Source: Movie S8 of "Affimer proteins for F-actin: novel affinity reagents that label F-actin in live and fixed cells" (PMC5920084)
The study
Affimers are small (~100 amino acid) non-antibody binding proteins. The authors took Affimers from a phage-display screen against F-actin and test them as actin probes in vitro and in live and fixed cells, alongside the existing probes Lifeact and F-tractin.

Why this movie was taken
It is one of a set of FRAP (fluorescence recovery after photobleaching) recordings, one per probe. Live COS-7 cells express a probe, here eGFP fused to Affimer 6 according to the supplement's list (the main text may imply a different movie order, so the probe is not fully certain). The single greyscale channel is the probe's fluorescence. The thin rectangle marks the area bleached with full laser power; the whole cell was then imaged at low power. Zeiss 880 confocal, 37 °C, about 1 frame per second; the clock (top left, min:sec.ms) runs from 0 to about 1 min 37 s. Scale bar (top right) 2 µm.

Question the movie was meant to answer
After bleaching, does the probe's fluorescence return in the marked area, and if so, how quickly and on what structures?

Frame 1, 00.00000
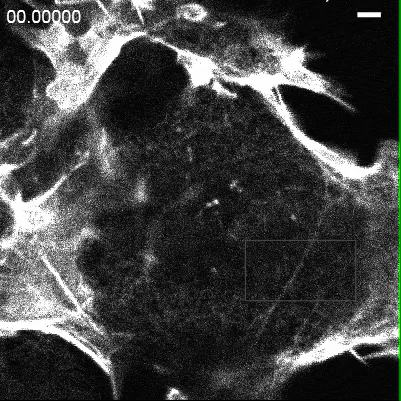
This COS-7 cell builds its shape from actin filaments, crosslinked into bundles and a cortical mesh and, in cells generally, pulled on by myosin II. The probe, probably Affimer 6 fused to eGFP, reports where it binds F-actin, plus whatever remains free in the cytosol. Signal is strongest along the concave cell edges, where thick arcs span between protruding corners, as expected of peripheral bundles under tension. A straight stress-fibre-like bundle crosses the left side of the cell, ruffled or spiky margins are also strongly labelled, and the broad interior holds only a faint haze, small puncta and a few thin fibres.

Bleaching permanently destroys the eGFP in the marked area without necessarily removing the actin. Recovery would then need unbleached probe to diffuse in and replace bleached probe on filaments, or labelled filaments to move or turn over. Fast return would point to weak, reversible binding; slow return to tight binding or limited exchange.

At time zero, one thin fibre runs through the rectangle and continues beyond it without an obvious break, and the surrounding haze shows no sharp step at the border. The region therefore looks unbleached, although its low signal makes a partial bleach hard to exclude. The dim interior extends far outside the rectangle, so it probably reflects sparse actin in this optical plane.

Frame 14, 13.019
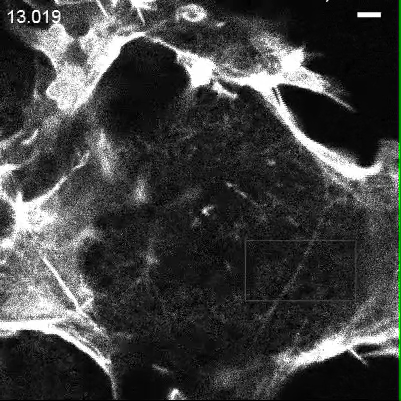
The probe is exchanging on intact actin within seconds. By 2 s the bleach has cut the labelled fibre at the borders of the marked area and left only about a fifth of the haze there, which confirms that time zero was the unbleached state. Haze within about 1 µm outside the border also drops by about 40% and refills by 13 s, as expected if mobile bleached probe had already spread outward, or if the bleaching light reached that far. The fibre is faintly traceable again at 4 s, has regained half of what it lost by about 6 s and matches its starting contrast by 13 s, with the haze returning at a similar pace. It reappears along its original path, with no bright segments sliding in and no clear front moving inward, and the peripheral arcs hold their positions. Bleached probe therefore most likely falls off and fresh probe binds, pointing to reversible binding; filament turnover is less likely, since actin in stress fibres of other cells exchanges with a time constant of about 5 min (PMC9639824).

Elsewhere in the interior, small actin-rich spots change shape, and one extends into a short beaded rod by 11 to 13 s. This may be local assembly or a structure moving into focus.

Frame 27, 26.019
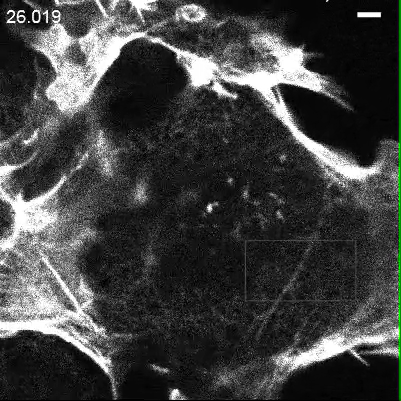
The probe's exchange on the marked fibre now appears nearly complete. The fibre stays on its original line, with no step at the border of the bleached area, and by 20 to 26 s its contrast there is about a quarter to a third above its starting value, while the haze beside it is also slightly above its start. Exchange alone cannot return more label than was lost, so focus drift or added actin must contribute. No slow fraction is evident, but this overshoot prevents one from being measured.

The small actin structures in the interior remodel much faster than the bundles. The beaded rod thins by 15 s, breaks up by 17 s, and is replaced by about 20 s by separate puncta, which form a loose cluster by 26 s. This could be short-lived branched actin on endocytic sites or vesicles, or dorsal protrusions shifting through focus; this probe alone cannot distinguish them. The peripheral arcs barely move, consistent with stable, tensed bundles. In the gap at the lower margin, a faint actin-rich rod strengthens and reaches about 1.5 µm in length.

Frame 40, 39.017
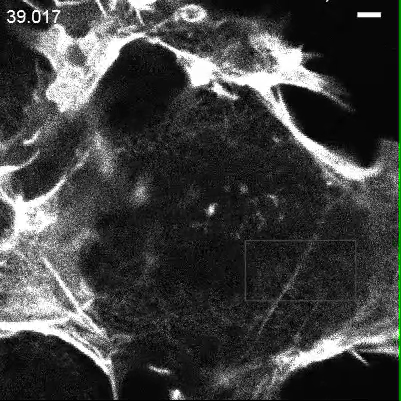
The probe on the marked fibre has settled into a near-steady state, with binding and release in balance. From 26 to 39 s the fibre keeps its line and its contrast changes by only about a tenth, with similar small gains in the unbleached stretch below the marked area. This levelling-off suggests that exchange was largely finished by about 20 to 25 s. It also argues against a large slow fraction, though a small one could hide in the noise of so dim a fibre. The peripheral arcs and the left-hand stress fibre also hold position, so the scaffold persists while its label turns over.

The interior actin spots behave differently from one another. The brightest stays in place and draws in from a hooked shape to a compact dot, while its fainter neighbours keep rearranging. One spot near the right-hand arc shifts almost 2 µm between 26 and 32 s, passing through intermediate positions while it dims. That stepwise path fits actin on a moving vesicle better than unrelated spots appearing in succession, although successive assembly along a track is not excluded.

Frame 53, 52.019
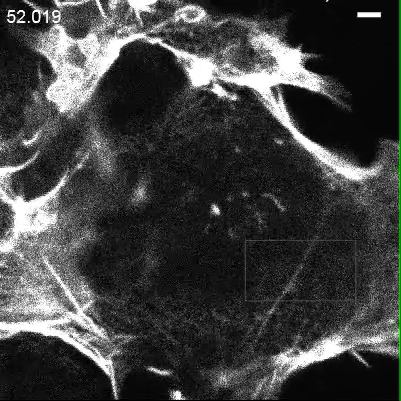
The probe on the marked fibre shows no slow second phase of recovery. From 39 to 52 s the fibre keeps its line and stays continuous across both borders of the bleached area. Its upper part weakens slightly both inside the area and in the unbleached stretch beyond it, while the unbleached lower stretch gains a little. A change that ignores the bleach border is more likely a tilt or shift of focus along the fibre than a change in binding. The peripheral arcs and left-hand stress fibre hold still.

The interior actin again forms elongated structures. From about 43 s, the faint spots right of the brightest dot give way to short curved segments, which change shape from frame to frame and by 52 s include a bent thread about 2 µm long. As with the earlier beaded rod, this happens within seconds, suggesting repeated local assembly and disassembly, perhaps on membranes or in small dorsal ruffles, though structures tilting through focus could look similar. The brightest dot persists, shifting by only about half a micrometre. The spot beside the right-hand arc brightens by 41 s and then stays nearly in place, so whatever moved it earlier has stopped.

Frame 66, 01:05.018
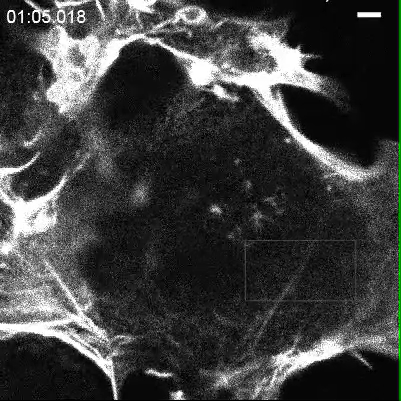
The marked fibre fades along its upper part, most simply because it is leaving the focal plane. By 65 s its contrast in the marked area has fallen by about a third from 52 s, the unbleached stretch above loses even more, and the unbleached stretch below does not fade. The fibre also broadens as it dims, as a defocused bundle would, and the left-hand stress fibre weakens too. The loss does not follow the bleach border, so it does not indicate that the probe has come off again.

The interior actin goes through another cycle of assembly and breakup. The bent thread looks branched at 54 s, fragments into puncta by 56 to 58 s, and is followed by 61 to 65 s by a loose, branched-looking cluster. Recurrence at the same site suggests a local, persistent driver of actin assembly, perhaps on membranes, though shifts in focus remain possible. The brightest dot stays put but dims and becomes less compact.

The spot beside the right-hand arc edges toward the arc, disappears at about 57 to 60 s and returns at 61 s within half a micrometre of where it was last seen. Reassembly at one site or a brief loss of focus would both fit. A second actin spot appears at 58 s near the arc's lower end, close to the top of the marked fibre, and persists.

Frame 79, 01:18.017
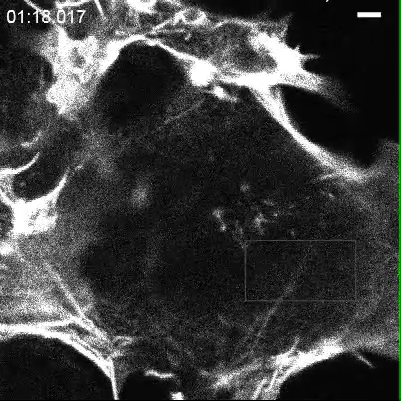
The marked fibre keeps fading and broadening, so its brightness no longer reports binding directly. By 78 s its contrast in the marked area is about a third lower than at 65 s and its width approaches twice the starting value, while the unbleached stretch below stays nearly constant. Its label is thus being spread by defocus rather than lost. The left-hand stress fibre dims and widens in the same way.

The interior actin keeps remodelling at the same site. The branched cluster first includes a loose, ring-like arc at 67 to 69 s, which by 72 to 78 s gives way to scattered puncta and short segments, while its brightest knot persists. The formerly compact dot beside it stretches from about 72 s into a short, two-part rod about 1 to 2 µm long. The ring-like arc would fit actin around a membrane compartment or a small dorsal ruffle, but this probe cannot identify either. The spot beside the right-hand arc is lost after about 75 s, while the second one, near the arc's lower end, is still present at 78 s.

Beyond the upper arc, a separate actin ring about 2 µm wide, closed until about 72 s, thins along its outer side and by 78 s is a nearly open basket. A thin fibre below the upper arc becomes clear only at 78 s, more likely through the focus shift than new bundle assembly. The main arcs hold position.

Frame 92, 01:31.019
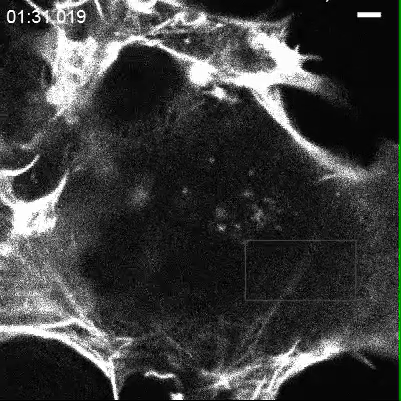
The marked fibre still carries its probe, although it is now clearly out of focus in its upper part. By 91 s it is fainter and about twice as wide as at the start, so the label summed across its width is close to the starting amount, and no new gap or step appears at the border of the bleached area. This is therefore not lost recovery, but the fibre's brightness can no longer serve as a measure of binding.

The interior actin shifts from connected segments toward separate dots. The two-part rod resolves into two puncta by about 83 to 91 s, while the neighbouring cluster keeps its central knot and loses most of its short threads. Isolated dots also appear farther out, two above the cluster by about 88 s and another to its left by 91 s. These would fit short-lived actin patches, perhaps on vesicles, though a changing focal plane could reveal them too: the thin fibre below the upper arc fades while fine fibres near the lower margin sharpen.

The spot near the lower end of the right-hand arc becomes diffuse and weakens after about 85 s. A short actin spike beside it, projecting inward from the arc, remains distinct. The main arcs hold firm.

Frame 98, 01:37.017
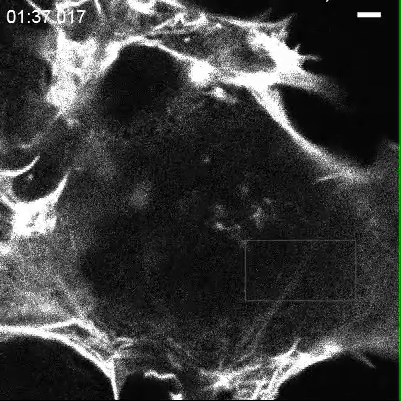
The probe ends the recording still on the marked fibre, as far as the drifting focus allows one to tell. At 97 s the fibre is broad and has only about a third of its starting contrast in the marked area. The unbleached stretch above has almost vanished, whereas the unbleached stretch below still has its starting contrast, so the fading follows depth along the fibre and not the bleach border. The early return of the label by about 13 s remains the clear result, most simply explained by reversible binding to a lasting filament bundle. The movie tests this only on that thin fibre and the haze around it: the thick peripheral arcs were not bleached, so their appearance says nothing about exchange there.

The interior actin swings back from dots toward short segments. The lower puncta of the cluster join into a bent segment by 97 s and the central knot persists. The isolated dot to the left fades from about 94 s, as does the nearer of the two above the cluster, while the farther one remains. This fits continued local assembly and breakup, though focus may contribute, since the left-hand stress fibre also softens without moving.

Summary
COS-7 cells hold their shape with actin bundles, while smaller actin structures assemble and break up within seconds. The probe, probably eGFP-Affimer 6, labels both, and its fluorescence depends on local F-actin and on exchange between bound and free probe. At 0 s one thin fibre crosses the marked area unbroken. By 2 s bleaching has cut the labelled fibre at the area's borders and removed about four fifths of the haze inside, with partial dimming about 1 µm beyond. The fibre is faintly back at 4 s, halfway by about 6 s and at its starting contrast by 13 s, on its original line. It climbs somewhat above that start and levels off at about 20 to 45 s. Most simply, bleached probe leaves a lasting bundle and fresh probe binds. From about 50 s the fibre's upper part, bleached and unbleached alike, fades and broadens to about twice its width, while the unbleached stretch below keeps its contrast. The left-hand stress fibre fades and broadens too, so focus drift explains this better than lost label. The peripheral arcs largely hold position, while an interior cluster repeatedly switches between puncta, threads and branched shapes.

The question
Yes: the probe's fluorescence returns on the thin fibre and in the haze around it. Frames at 2 s (loss), 4 to 6 s (partial return) and 13 s (starting contrast) show this, and 26 and 39 s show the levelling-off. A single-exponential fit gives a half-time of about 7 s for both fibre and haze, but this rests on one dim fibre in one cell. The rise above the starting contrast shows that focus or actin amount also changed, so I cannot give a mobile fraction or exclude a small slow fraction. In the companion recordings, the one listed as Lifeact regains half its loss within about 1 s, while those listed as Affimers 14 and 24 need more than a minute. This probe is intermediate, although the bleached structures differ between recordings. Reversible binding over several seconds is the likeliest cause: in other cells stress-fibre actin exchanges with a time constant of about 5 min (PMC9639824), and different actin-binding probes recover on stress fibres at very different rates, up to about a minute (PMC10976963). Actin turnover was not measured here. The thick arcs were not bleached, so their exchange is untested.

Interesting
1. The interior actin cluster keeps remodelling at one site from about 11 to 97 s. A persistent local driver, such as Arp2/3 on membranes, could explain this. I am confident of the shape changes but not of their cause. Fast z-stacks with membrane or endocytic markers, and Arp2/3 inhibition with CK-666, would test it.

2. Actin forms a ring about 2 µm wide beyond the upper arc. It is closed from 0 to about 72 s, then loses its outer side and is an open, U-shaped basket from about 78 to 97 s. It could be a small circular ruffle or macropinocytic cup changing shape, or a tilted structure leaving focus. Confidence is high that the outline opens and low on identity; z-stacks and dextran uptake with a membrane dye would test it.

3. An actin-rich thread in the gap at the lower margin is about 1.7 µm long at 26 s and lengthens steadily to about 3 µm by 97 s, becoming wavy, while fine bundles sharpen nearby. It could be a growing protrusion or a retraction fibre. Confidence is moderate that it lengthens in this plane and low that it grows, because focus drifts; z-stacks with a membrane label, and formin inhibition, would help.

